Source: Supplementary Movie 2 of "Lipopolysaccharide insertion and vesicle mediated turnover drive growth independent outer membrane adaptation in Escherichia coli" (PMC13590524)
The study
The authors tag LPS, the main glycolipid of the outer leaflet of the outer membrane, with clickable sugar analogues and use super-resolution microscopy to follow where it is inserted and what becomes of it afterwards.

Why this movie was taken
It is one of three optical sections (lower outer membrane, mid-cell, upper outer membrane) from time-lapse 3D-SIM² imaging of live E. coli BW25113 cells; by file order and appearance this is the mid-cell section. Before imaging, LPS was metabolically labelled with Kdo-azide and coupled to Alexa Fluor 488 by copper-free click chemistry, so the signal (shown in magenta) reports pre-existing 'background' LPS; LPS made after labelling is not fluorescent. Cells were mounted on M9 medium/agarose pads at 37 °C. Single panel; time is printed in the frames, 0 to 30 min. A scale bar is drawn but its length is not given in the frames.

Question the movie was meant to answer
Where is the pre-existing LPS in the mid-cell section, and does its distribution change over time?

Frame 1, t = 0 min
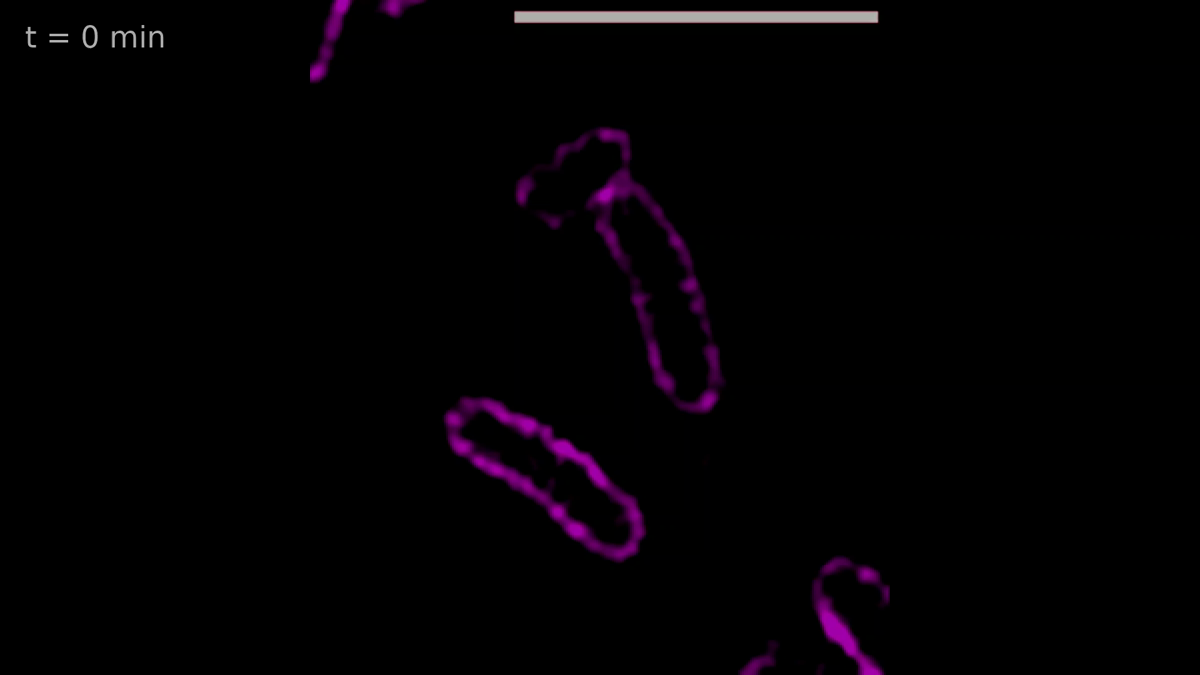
These E. coli cells are enclosed by an outer membrane whose outer leaflet is mostly LPS, packed tightly by divalent cations bridging neighbouring molecules and by interactions with outer-membrane proteins. From other work, LPS is built at the inner membrane, flipped by MsbA and carried across the periplasm by the Lpt bridge to LptD/E, which inserts it into the outer leaflet. New LPS has been mapped along the whole cylinder and at the septum but not at finished poles (PMC11898776), and once inserted it barely diffuses (PMC11912417). Here Kdo-azide marks only LPS already made, so new insertion should appear as dimming or unlabelled gaps. If insertion is concentrated at few sites and old LPS is held in place, gaps should stay local and widen. Even thinning would be less telling, since it could come from mixing or from insertion at many closely spaced sites.

At the start, the old LPS lies around the whole periphery of the central rod, poles and side walls alike, while the interior is nearly dark, as expected for surface glycolipid cut in mid-section. The label is uneven, with brighter patches along the envelope, which may reflect clustering, uneven labelling or small membrane folds; reconstruction can exaggerate such graininess. The neighbouring rod carries less label, and its junction with the shorter cell is brighter, probably because two envelopes meet there. The faint signal inside the central rod is too weak to call a septum.

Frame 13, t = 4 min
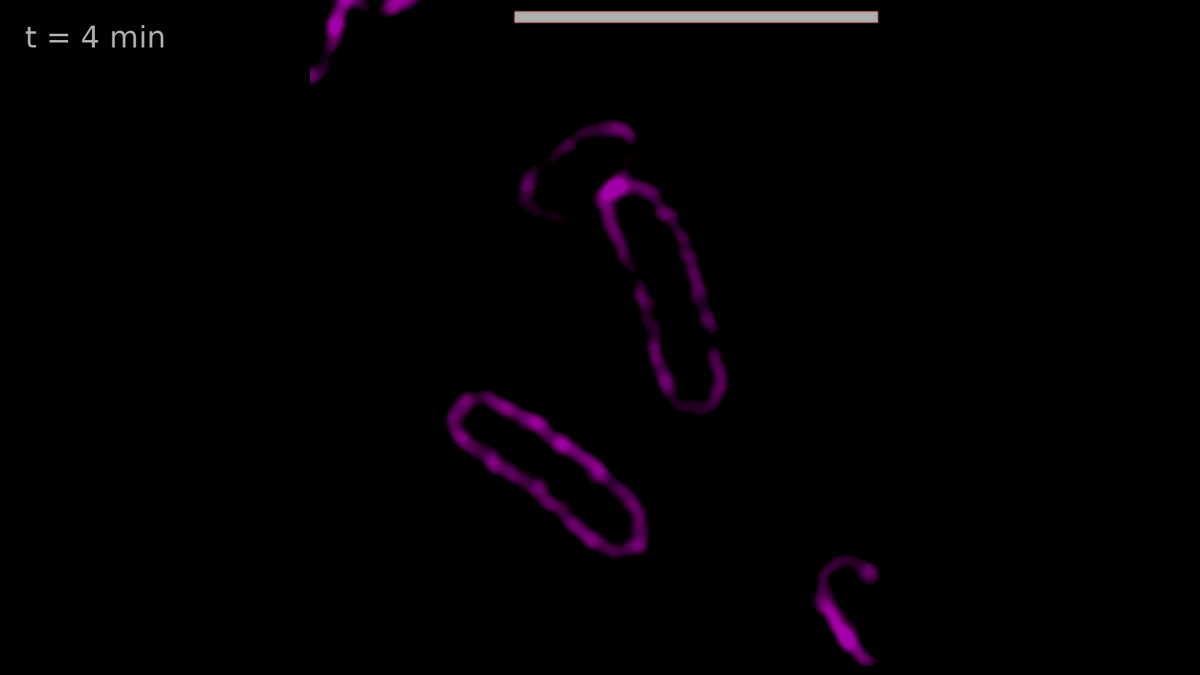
The outer membrane keeps its old LPS at the cell surface over these four minutes, and the label shows neither wholesale loss nor rapid mixing. In the central rod it still rings both poles and side walls. The faint internal signal has gone, so it was probably noise or out-of-focus label rather than an early septum.

The neighbouring rod now has two gaps in its old LPS, one on each flank but at different positions along its length. Both are present at 2 and 4 min and lie where label was already weak, whereas a break at the far pole at 2 min has closed again. Local insertion of unlabelled LPS could dilute such sites, but both rods have lengthened by only about 2%, too little to account for gaps this wide, so a small focus shift or reconstruction dropping weak signal is more likely. Gaps that widen as the cell elongates would favour insertion.

The rod's pole at the junction is now a distinct bright cap, while the shorter cell's facing wall has faded, possibly because that cell tilted.

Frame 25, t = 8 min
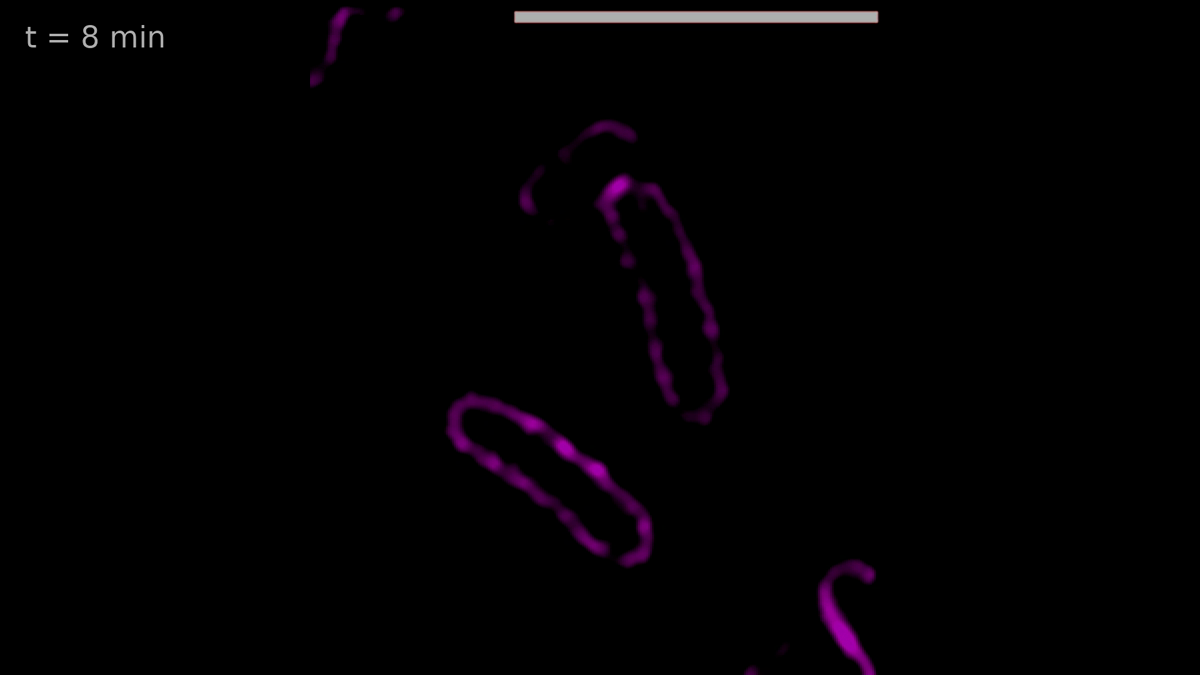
Both rods now appear to be elongating: from pole to pole the central rod is about 3% longer than at 4 min and the neighbour about 5%, though part of that could be a small tilt. If the elongation is real, their outer membranes must be taking in new, unlabelled LPS, while the old LPS stays largely where it was. Along the central rod's flank facing its neighbour, three bright patches keep their order and nearly their spacing, which fits poorly with free mixing and better with LPS held in a slowly diffusing, crowded leaflet.

The neighbouring rod's two gaps have parted ways. One persists and looks slightly wider, as local insertion would predict; the other has filled with faint label, so it was probably weak signal near the detection limit. New breaks near one pole of each rod need similar caution, since poles usually insert little LPS. The neighbour's overall dimming could combine dilution, bleaching and focus, and cannot by itself show LPS loss.

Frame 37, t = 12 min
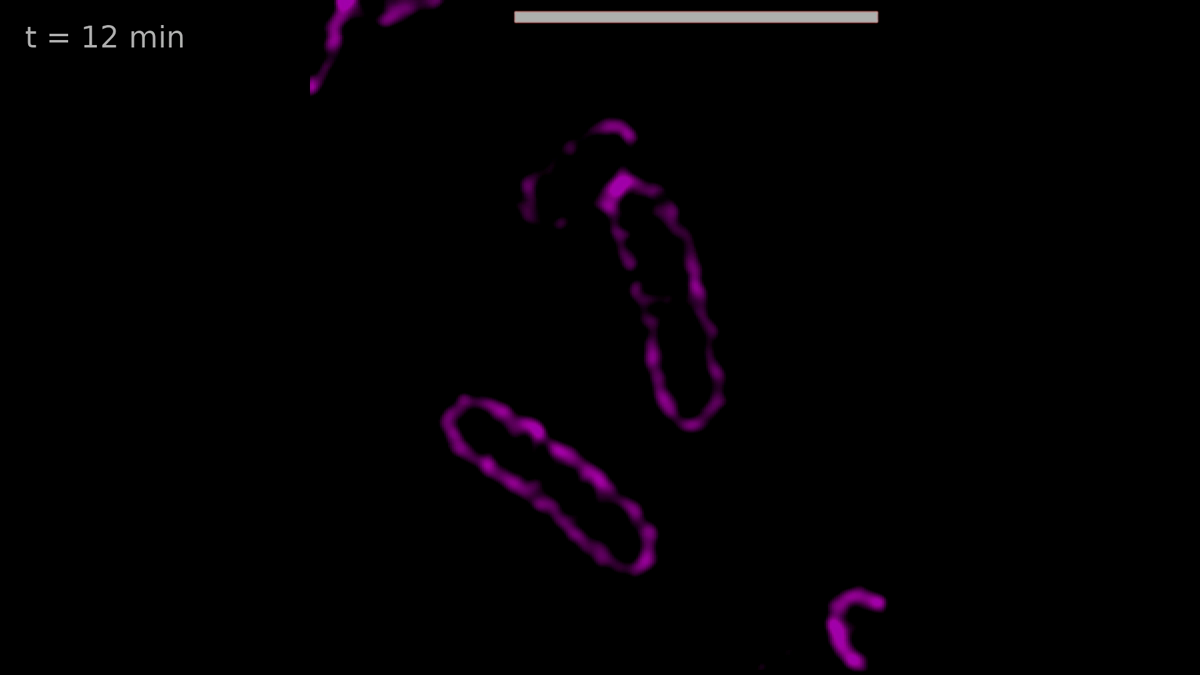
Both rods keep elongating: the central rod has gained about 4% since 8 min and the neighbour about 2%. That makes a small tilt a less likely explanation and points to steady growth, with new unlabelled LPS being inserted. Old LPS remains around the periphery: the central rod's three bright patches keep their order and near-constant spacing, which still favours restricted mixing.

The breaks at the poles have refilled with label, so, as suspected, they did not mark insertion. The neighbour's envelope has also brightened again; since unlabelled LPS cannot add signal, its dimness at 8 min was mostly focus or display scaling, not dilution.

The neighbour's flank facing the central rod stays thin and broken on the junction side of mid-cell, the best candidate for local insertion, although the gap's edges shift between time points. From the same flank a faint strand reaches inward, almost exactly halfway between the poles. It could be early constriction, but it is one-sided, barely detectable and not accompanied by clear narrowing. The bright cap at the junction persists, consistent with an inert pole retaining old LPS, or with two envelopes meeting.

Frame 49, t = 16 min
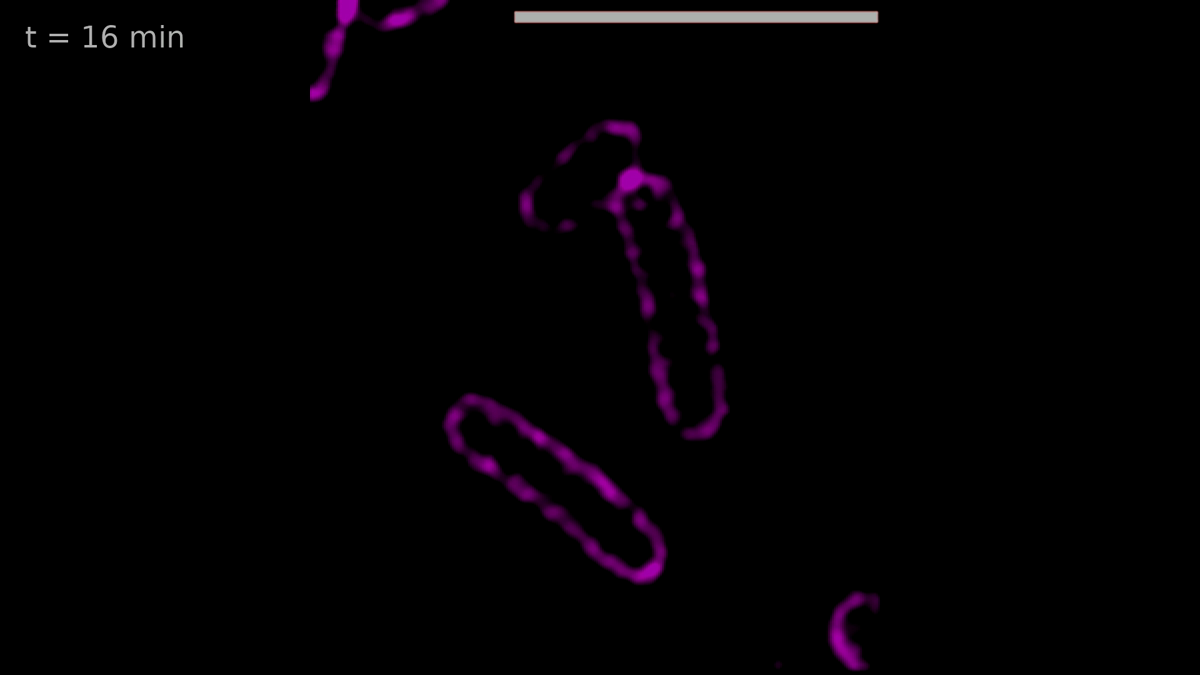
Both rods keep growing, by about 4-5% since 12 min; at that pace they would double in a little over an hour. Each outer membrane is therefore still diluting its old LPS with unlabelled molecules, yet the label stays around the whole periphery and does not move into the interior. The central rod's three bright patches keep their order. Their spacing wobbles by about 10% between time points, because the patches are broad, but since 4 min it has widened no more than the rod itself, so old LPS still appears to mix slowly while the surface stretches out between patches.

The neighbour's best insertion candidate has weakened: faint label now bridges that gap, and a break has opened farther along the same flank, near mid-cell. The opposite flank, already thin at 12 min, also has a gap. This shifting could reflect dispersed insertion, but sparse label near the detection limit explains it equally well. The inward strand has gone, so it gives no lasting evidence for a septum. In the central rod, short inward stubs faced each other from both flanks near mid-cell at 14 min and have also disappeared.

The shorter cell's facing wall is faintly visible again and meets the bright spot at the junction, favouring touching envelopes over an LPS-rich pole.

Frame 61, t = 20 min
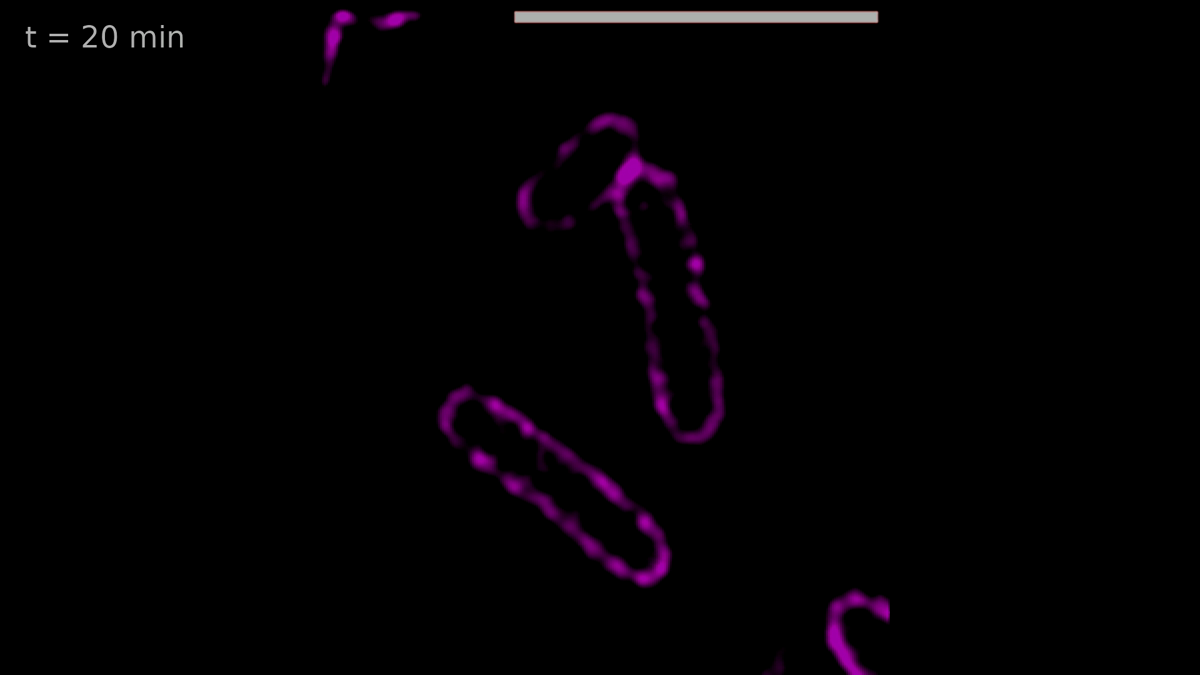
Both rods keep growing, again by about 4-5% pole to pole, so unlabelled LPS continues to enter a surface where old LPS still marks poles and side walls. In the central rod's flank facing its neighbour, the middle of the three patches has faded into a thin line, but the outer two have separated only about as much as the whole cell has lengthened, and patches on the opposite flank behave the same way. Probable dispersed growth explains this better than one local insertion zone, and the fading may be a detection effect.

The central rod's most striking event came at 18 min, when a thin arc of label spanned the cell from flank to flank almost exactly at mid-cell. It may be an early septal fold carrying old LPS, or the upper or lower surface briefly entering the section. By 20 min only a faint one-sided strand remains, closer to the pole away from the neighbour, and the walls do not clearly constrict, so division cannot yet be claimed.

In the neighbour, the mid-cell break on the inner flank had a slightly inturned end at 18 min. The flank gaps have now refilled, the far pole is continuous and new breaks separate beads on the outer flank. Since new LPS is dark, refilling reflects detection or focus, or old LPS moving in, and argues against those gaps as stable insertion sites.

The central rod's pole nearer the neighbour has become brighter relative to its side walls since 12 min. Growth of under 10% could not dilute the walls that fast, so tilt or focus probably contributes.

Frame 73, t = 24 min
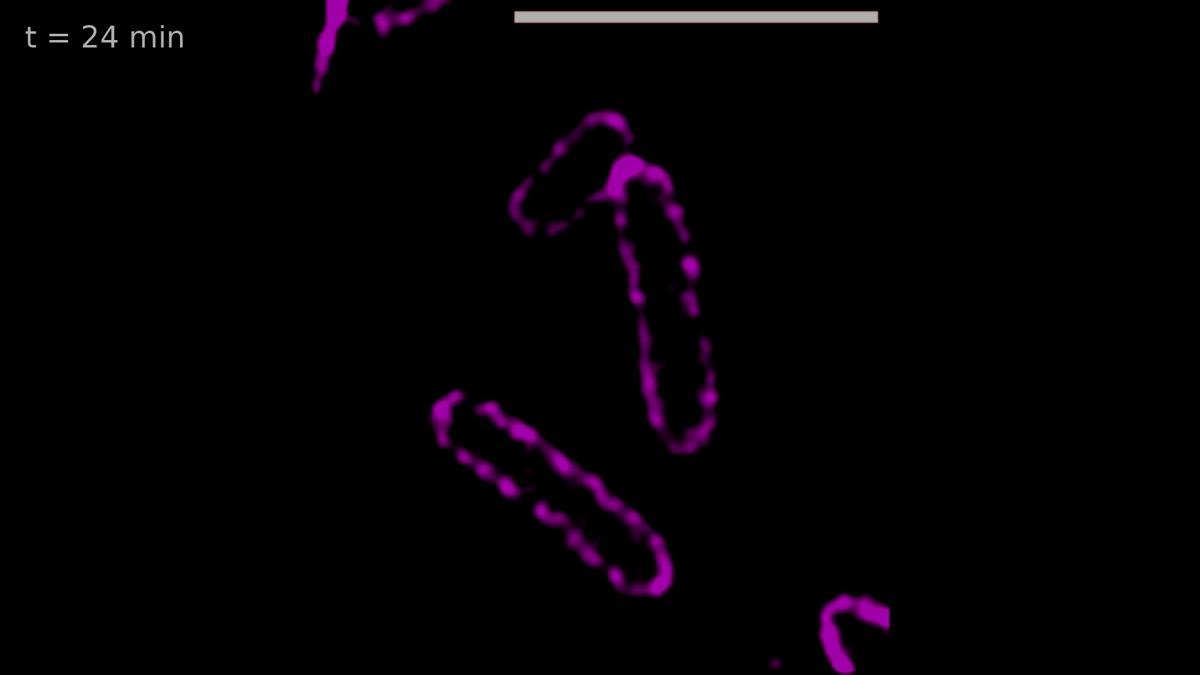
Both rods are still lengthening, by roughly 4-6%, so their outer membranes must keep adding unlabelled LPS while old LPS stays around sides and poles. Each now has a side-wall gap near mid-cell. In the neighbour, the narrow break on the outer flank widened step by step over these four minutes. In the central rod, the flank facing away from the neighbour thinned, then opened. This progression fits local insertion parting old LPS better than the earlier flickering gaps did. The neighbour's waist beside its gap is also slightly narrow, about 10-15% less than the two halves at both 22 and 24 min. That could be the start of constriction, although the indentation is shallow and no septum crosses the cell. The central rod has no comparable steady waist.

The central rod's other flank argues for caution. Its faded middle has become bright and beaded again, so that fading did not mark lasting insertion of dark LPS. The strand seen at 20 min has mostly gone, leaving a septal fold there unproven.

Both its poles are bright, but other cells have brightened too; unlabelled LPS cannot add signal, so focus or scaling is likely. Polar retention of old LPS remains plausible, though a break beside the pole farther from the neighbour persists.

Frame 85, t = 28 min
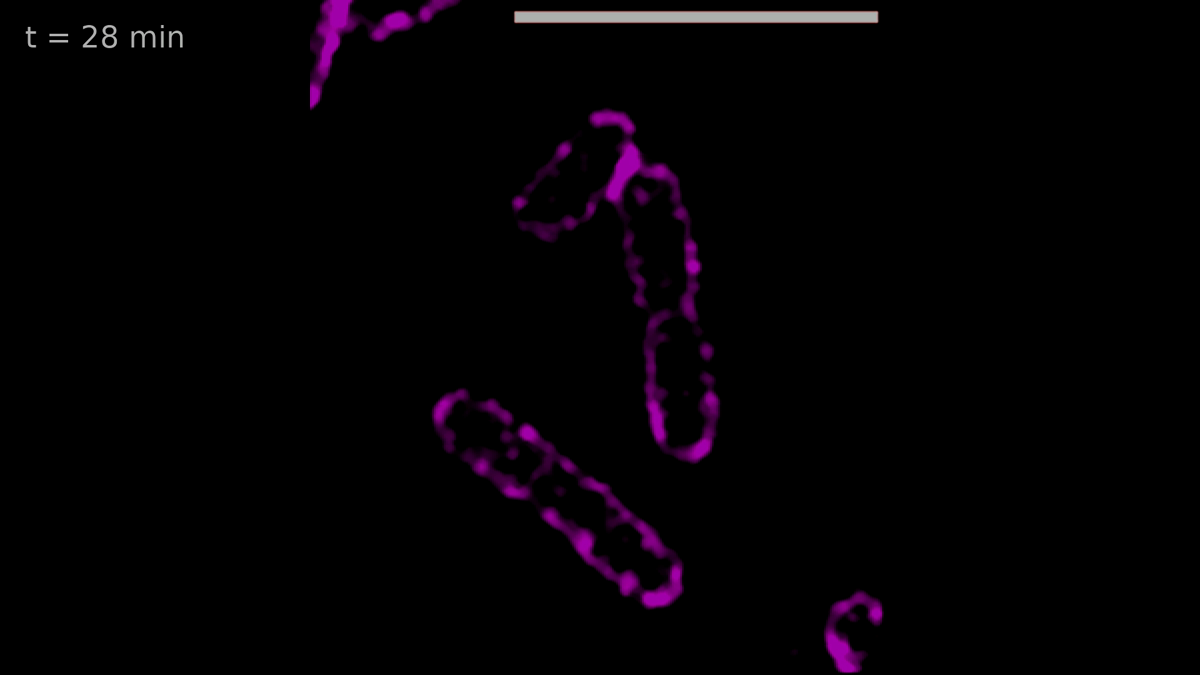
The neighbouring rod is now dividing: at mid-cell its outer membrane is drawing inward, carrying some old LPS with it. The two flanks approach each other until the envelope there is about 30% narrower than either half, following weaker narrowing at 24 and 26 min. A faint arc spans the cell like the new pole of its far half, although it could partly be the constricted surface seen just above or below the section. The central rod shows a similar, weaker arc at about 0.4 of its length, close to where strands appeared earlier, but its walls have narrowed only slightly, so division there is not established.

The gaps seen at 24 min lie at or beside these sites. Old LPS is sparse there, as expected if growth at the division site adds unlabelled LPS, which other work has observed (PMC11898776), while the neighbour's far pole keeps brighter label. In E. coli generally, FtsZ-guided wall synthesis drives constriction and Tol-Pal helps the outer membrane follow (PMC7066135). Some caution is needed, because interior specks appeared in every cell at once, suggesting out-of-focus label from the upper and lower surfaces, which may also explain the arcs' sudden visibility.

Both rods lengthened by about 4%, so elongation continued during constriction. The bright junction is now a straight band, further supporting touching envelopes.

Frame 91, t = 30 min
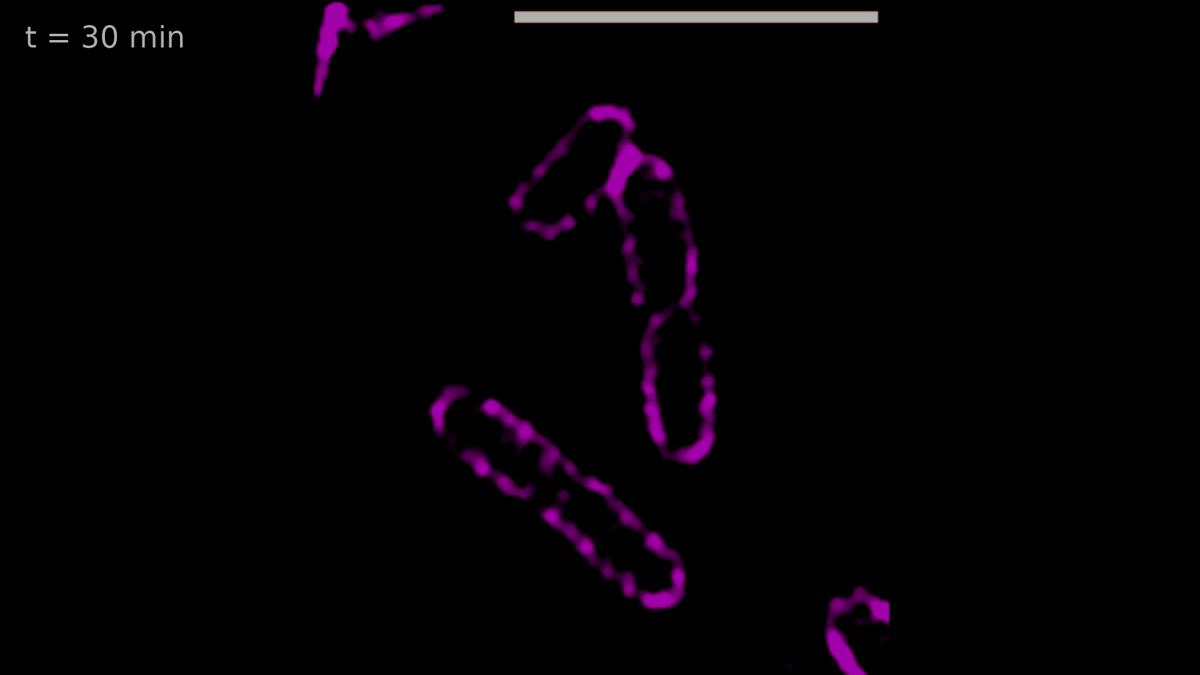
The neighbouring rod's envelope is still drawn in at mid-cell, so division there now looks more secure, although the constriction has not measurably deepened since 28 min. One flank curves inward to meet the tapered end of the far half. The interior specks have thinned but not wholly gone, especially in the central rod; they probably come from the surfaces above and below, whereas the constriction persists. Breaks in old LPS flank it on both sides, as expected if growth there inserts unlabelled molecules, though side-wall gaps have flickered elsewhere. Whether the two compartments have sealed cannot be told from this label.

Septation in the central rod remains uncertain: its arc has broken into a one-sided inward strand facing the gap that opened on the other flank by 24 min, and the walls there are only slightly narrowed. The pole farther from the neighbour has a bright cap with breaks on both sides, though similar gaps have flickered before.

By the end, old LPS still lies around the periphery in discrete patches, bright at several poles and sparse at the division site. This favours slow mixing and dilution by growth over loss or internalisation, but brightness at individual poles is not enough to show that old LPS has gathered there.

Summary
E. coli* builds LPS inside the cell, and the Lpt bridge delivers it to the outer leaflet, where divalent cations and neighbouring proteins are known to hold it tightly. Only LPS made before imaging fluoresces here, so growth should dilute the label. At 0 min, old LPS surrounded the two main rods unevenly. Both rods elongated through the movie, ending about a third longer (a doubling time of roughly 70 min), while old LPS stayed peripheral and became more broken into patches. Three patches on one flank of the central rod kept their order and their relative positions along the rod for most of the first 24 min, apart from fading of the middle one around 18-20 min, which suggests slow mixing and fairly even growth between them. Many side-wall gaps opened and refilled, so single gaps are weak evidence for insertion. The neighbour's mid-cell narrowed slightly by 22-24 min and was about 30% narrower than its halves at 28 and 30 min, so it was constricting. In the central rod an arc crossed mid-cell at 18 min and a weaker one formed at 28 min, but its walls narrowed only slightly and septation stayed uncertain. Neither completed separation nor the division machinery was visible.

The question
Old LPS in this section lies around the cell periphery, at poles and side walls, with little convincing interior signal; the specks at 28 min resemble label from the upper and lower surfaces. Its distribution changes modestly: the fairly continuous outline at 0 min becomes more patchy from about 14 min onward, and label is sparse beside the neighbour's division site. Growth by dispersed unlabelled insertion into a slowly mixing membrane would explain this. The movie answers the question partly. Peripheral location is clear, but polar retention is not shown. One pole of the central rod brightened relative to its side walls between 12 and 18 min, too fast for growth alone, while its other pole showed no consistent gain. Growth should dilute the label by only about a quarter overall, less than brightness swings between time points, and the brightest sites reach the top of the display, so intensities cannot measure dilution or loss.

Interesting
First, the neighbour's constriction carries faint old LPS along the forming end at 30 min. New poles may therefore inherit some old LPS rather than being built wholly from new molecules. I am fairly sure of the constriction but less sure of the inheritance. A two-colour old/new LPS label with FtsZ and Tol-Pal markers would test it.

Second, the junction between the shorter cell and the neighbour becomes a bright band by 30 min. Two touching envelopes are the likeliest cause; membrane folding or LPS-rich contact is speculative. Compare its integrated, unclipped signal in full 3D stacks with two single walls, and label adjoining cells differently to detect exchange.

Third, the central rod's patches spread apart roughly in step with the cell instead of dispersing. They may be stable LPS clusters; from other work, LPS is clustered and immobile and inserts widely over the surface (PMC11912417). I am moderately sure, given reconstruction graininess and the loss of the pattern after 24 min. Faster imaging with a porin marker, fixed-cell controls and photobleaching recovery would help.

